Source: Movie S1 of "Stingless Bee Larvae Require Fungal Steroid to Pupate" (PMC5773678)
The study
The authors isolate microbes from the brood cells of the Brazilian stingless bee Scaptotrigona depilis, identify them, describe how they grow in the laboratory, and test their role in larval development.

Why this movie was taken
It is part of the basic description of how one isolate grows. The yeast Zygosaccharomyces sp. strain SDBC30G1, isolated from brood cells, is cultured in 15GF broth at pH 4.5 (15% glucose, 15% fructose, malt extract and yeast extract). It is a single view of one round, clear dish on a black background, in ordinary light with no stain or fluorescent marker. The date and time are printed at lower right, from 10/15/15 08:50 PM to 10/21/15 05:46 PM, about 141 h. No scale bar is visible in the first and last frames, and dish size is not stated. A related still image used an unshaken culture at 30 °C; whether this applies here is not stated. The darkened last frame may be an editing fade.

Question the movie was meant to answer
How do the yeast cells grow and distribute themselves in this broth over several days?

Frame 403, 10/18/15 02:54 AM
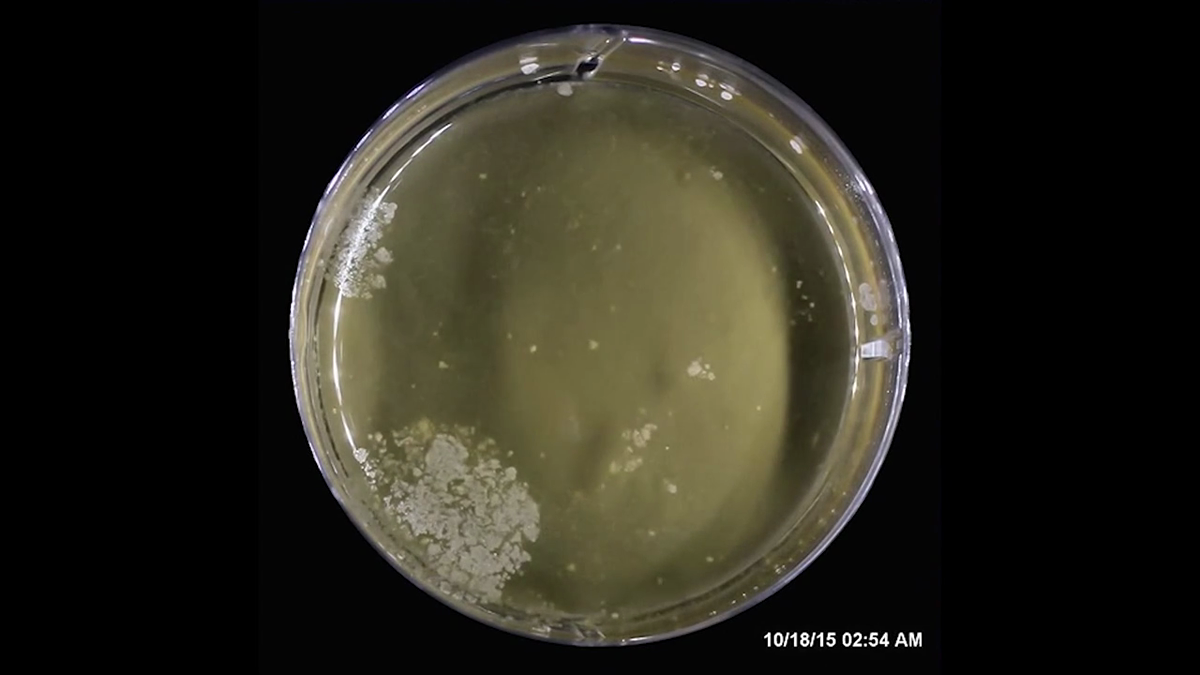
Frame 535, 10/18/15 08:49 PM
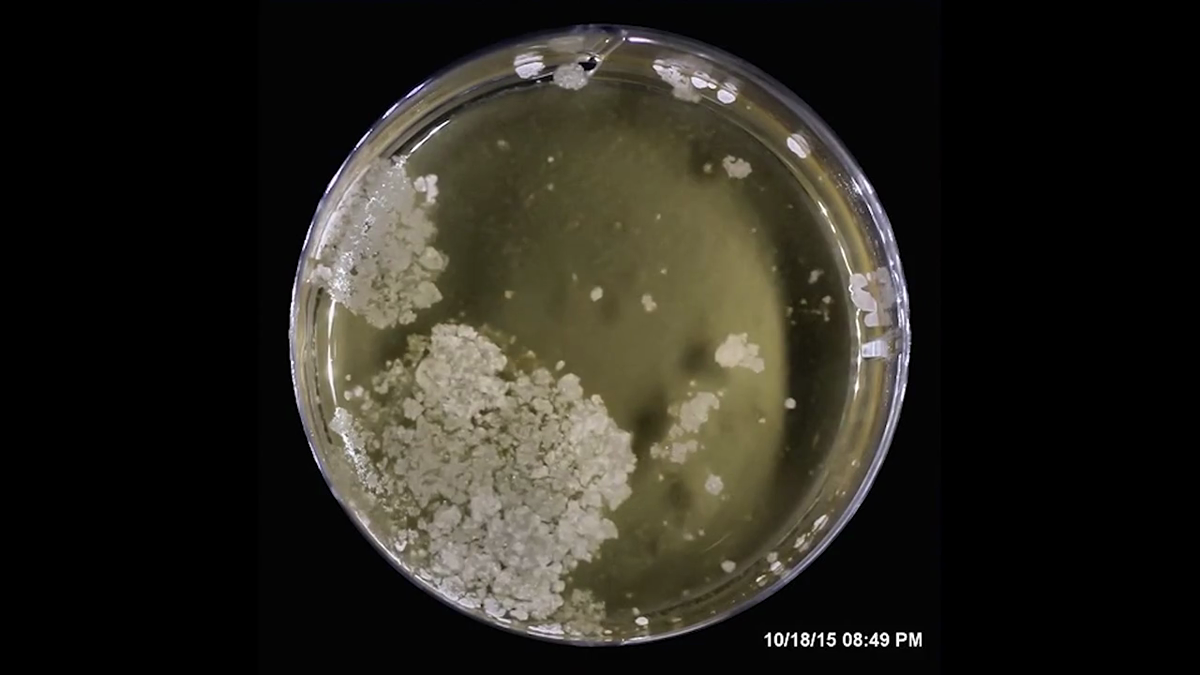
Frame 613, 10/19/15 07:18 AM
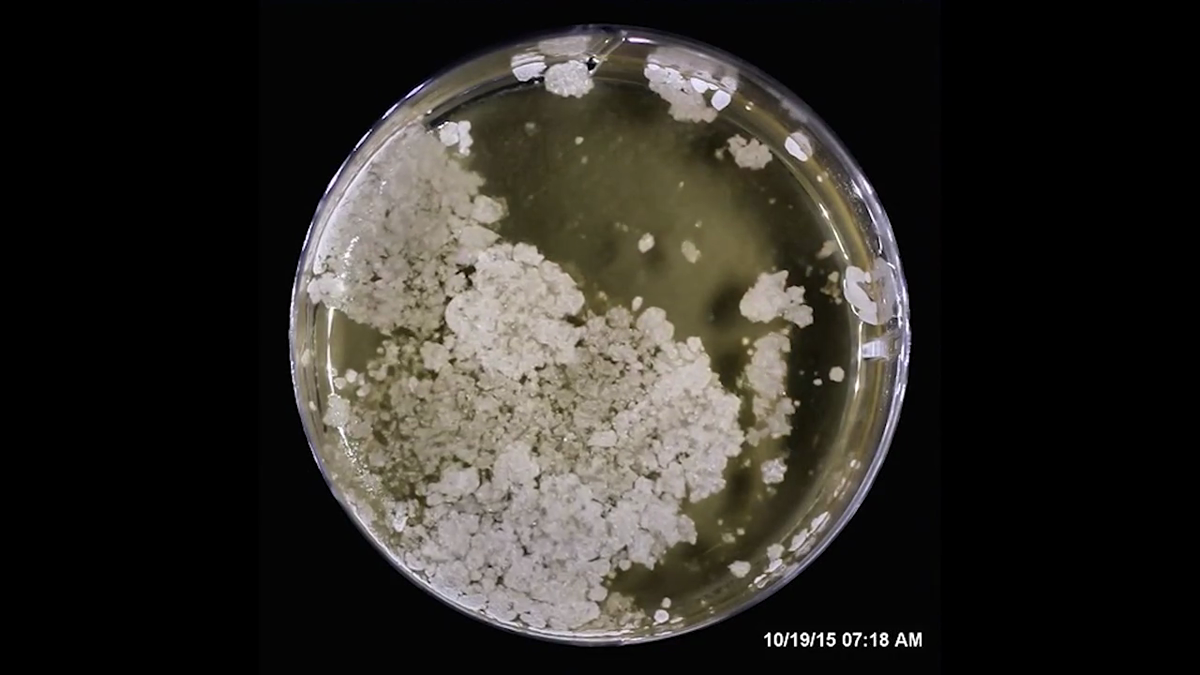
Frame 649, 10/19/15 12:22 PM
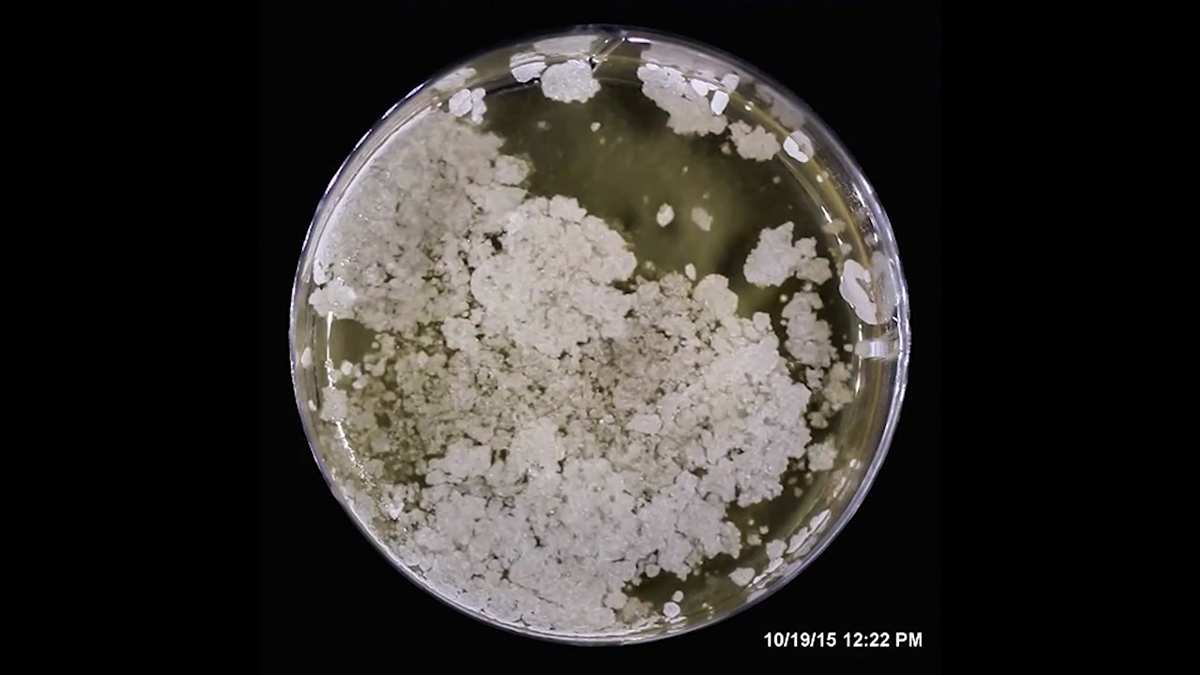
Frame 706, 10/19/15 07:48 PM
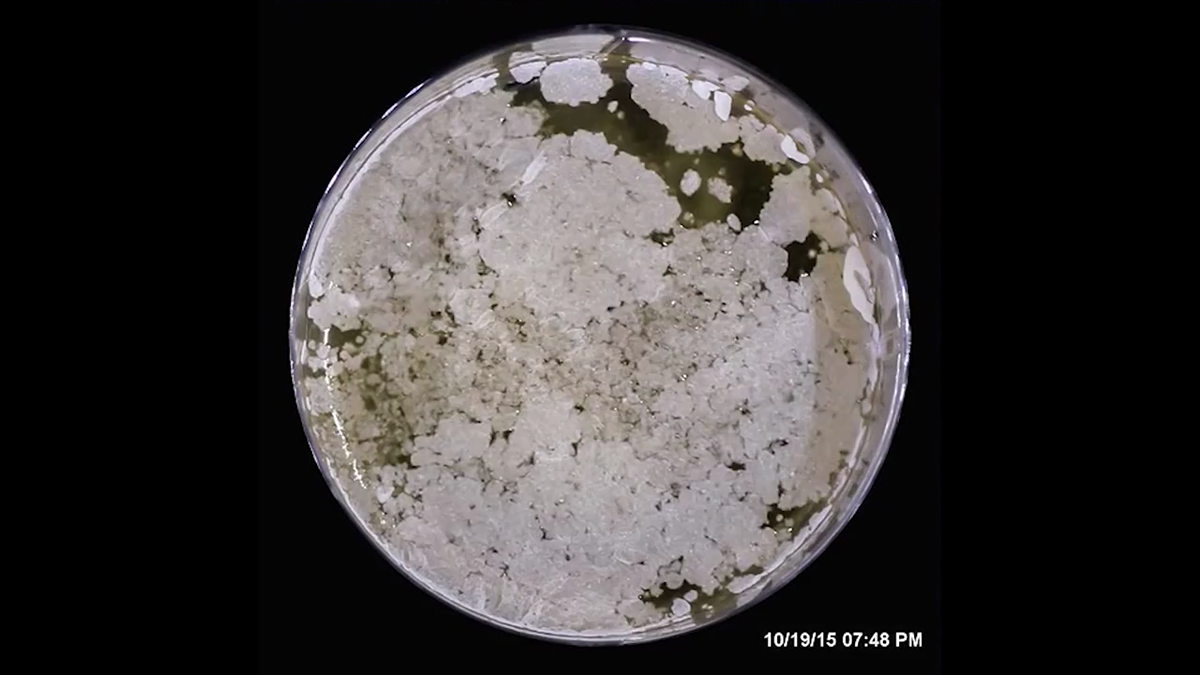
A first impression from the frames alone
Free floats move steadily closer for days without touching, as if the open surface were itself a compressible skin. Seen: two neighbouring floats are carried the same way ahead of the raft, and their centre spacing falls smoothly to roughly half by frame 706 (read by eye from the close-ups), while both enlarge and open liquid still separates them from the raft for most of that time. Established: small floats on a clean liquid surface often attract each other capillarily and snap together once near. Here they approach slowly and remain separate. Inference: an invisible surface layer (secreted protein, lipid or surfactant, or a sparse cell film) may transmit the raft's push and resist merging. Slow flow in the broth beneath is an alternative. The notes mention an unseen film only in passing; pair spacing gives a direct test.

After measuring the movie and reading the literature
Yeast raft carries distant floating clumps before it
In one dish, small yeast clumps floating well ahead of a spreading yeast mat were all carried away from it and many were squeezed closer together over two days; an invisible surface film could pass on the push, but no film was tested and the squeezing is uneven.

The claim needs beads at mid-depth, surface tension, rheology and a cut surface; none can be had from this movie. The one available test, compression in step with the loss of open area, came out mixed. What follows concerns about twenty floats in one dish.

This yeast ends as a wrinkled mat. Before that, a raft spreads from the lower left while small clumps float on open broth. The first reader saw two clumps draw together without meeting, and that is real: their centres stay about 61 px apart for roughly a day while both drift, then close to 30 px by frame 705 as both grow. They meet only when the last hole shuts, around frames 763-807.

The pair is not special. After merging neighbouring detections, 17 of 18 to 21 of 21 moving floats per window, more than 50 px ahead, travel away from the raft. Those over 100 px ahead move at 1.4-2.4 px/h. Motion fades slowly, over about 200-290 px, and in two of five windows no decay is detectable. Marks that do not move lie among the floats: 7 of 11 are within 40 px of a moving one, and one shifted no more than 0.4 px. The camera did not cause this.

Does the surface among the floats shrink with the open area? Among nine hand-tracked floats it does: median triangle 0.78 over frames 389-539, open area 0.76-0.81. Among all merged floats it does not: they lose less than the open area in all five windows, and net loss is clear in only three. Next to the raft the area first grows slightly. So squeezing is real but uneven, and the 'skin' is not a uniform one.

I infer, at about 55%, a fluid surface-active layer that passes on the raft's push, because a clean shallow surface should not carry motion so far. Depth is unstated, and the static marks may be stuck to the bottom, so flow in the broth remains a serious rival. Attraction is not the main cause, since the closest pair did not approach, but other floats predict only 44-60% of this pair's approach, so it may help late.

The composition is unknown; peptides of the medium would suffice, and dark gaps argue against a dense cell sheet. The paper reports only floating pellicles and the finished mat. The nearest work opened describes compression of bacterial pellicles against walls. What is new here is modest: carriage of clumps ahead of a yeast raft, in one dish.

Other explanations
1. Flow in the broth (return flow, convection): about 25%. For: it too would carry floats, and would not need compression to match the open area, which it does not in the unselected set. Against: the motion points away from the raft for nearly every float and reaches far. Static marks may be stuck to the bottom, so mid-depth flow is not excluded.
2. Marangoni outflow from surfactant released by the raft: about 13%. This also needs a surface film. For: floats already move at 0.8 px/h at frames 221-251, when the raft is very small. Against: no surface-tension data.
3. Capillary attraction as the main cause of the pair's approach: about 5%. Against: spacing is flat for about 24 h; over frames 389-639 other pairs shrink as much (A-D 0.41, B-N 0.57) and the closest pair, A-O at 26 px, hardly changes (0.94). For, as a late contribution: the pair approaches more than its neighbours predict, mostly after frame 600.
4. Contact pushing: under 1%; floats move 80-300 px ahead.
5. Camera drift or zoom: under 1%.

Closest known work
Nearest opened: PMC8157956 (passages). Vibrio cholerae pellicles begin as founder microcolonies, a thinner cell layer fills the gaps, and compressive stress builds once the confluent pellicle meets the wall. Same: islands, filling, compression against a wall. Left as new: islands carried across a still open surface ahead of a yeast raft, measured in one dish.
PMC9005697 (passages): interfacial rheology of B. subtilis pellicles, noting that surfactin lowers elasticity and surface tension. Same: interfacial mechanics of a growing pellicle. Differs: bacteria, no tracers.
PMC4830823 (passages): flor yeast aggregates float on trapped CO2 and build a film through FLO11. Same: floating yeast aggregates. Differs: no surface mechanics in the passages read.
PMC5822344 (passages): E. coli microcolonies as rigid rafts; motion from swimmers, not from a growing raft.
PMC11754971 (passages): surfactin speeds pellicle formation; no float carriage in the passages read.
Openings only, not opened: PMC10905994, PMC4920280, PMC5884953. Compression of surface layers in a Langmuir trough is established physics (search).

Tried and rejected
A uniformly compressed skin: the merged, unselected floats compress too little in 5 of 5 windows, and the unmerged set also (0.89 against 0.78). My hand-tracked triangles, which match, are chosen floats and not independent. Static-mark triangle areas as a control: partly circular, since marks were selected by low speed; replaced by the speed split and the local comparison. One affine field: predicts 44% of the pair's log approach (local fit 60%). A single power law of spacing against open area: slopes 0.65 early, 0.35-0.41 in the middle, 0.11 late. Blob tracker for late A/B: B drifted off its clump late, replaced by segmentation. M proved a static mark and H failed to track. The first drift check ran out of memory.

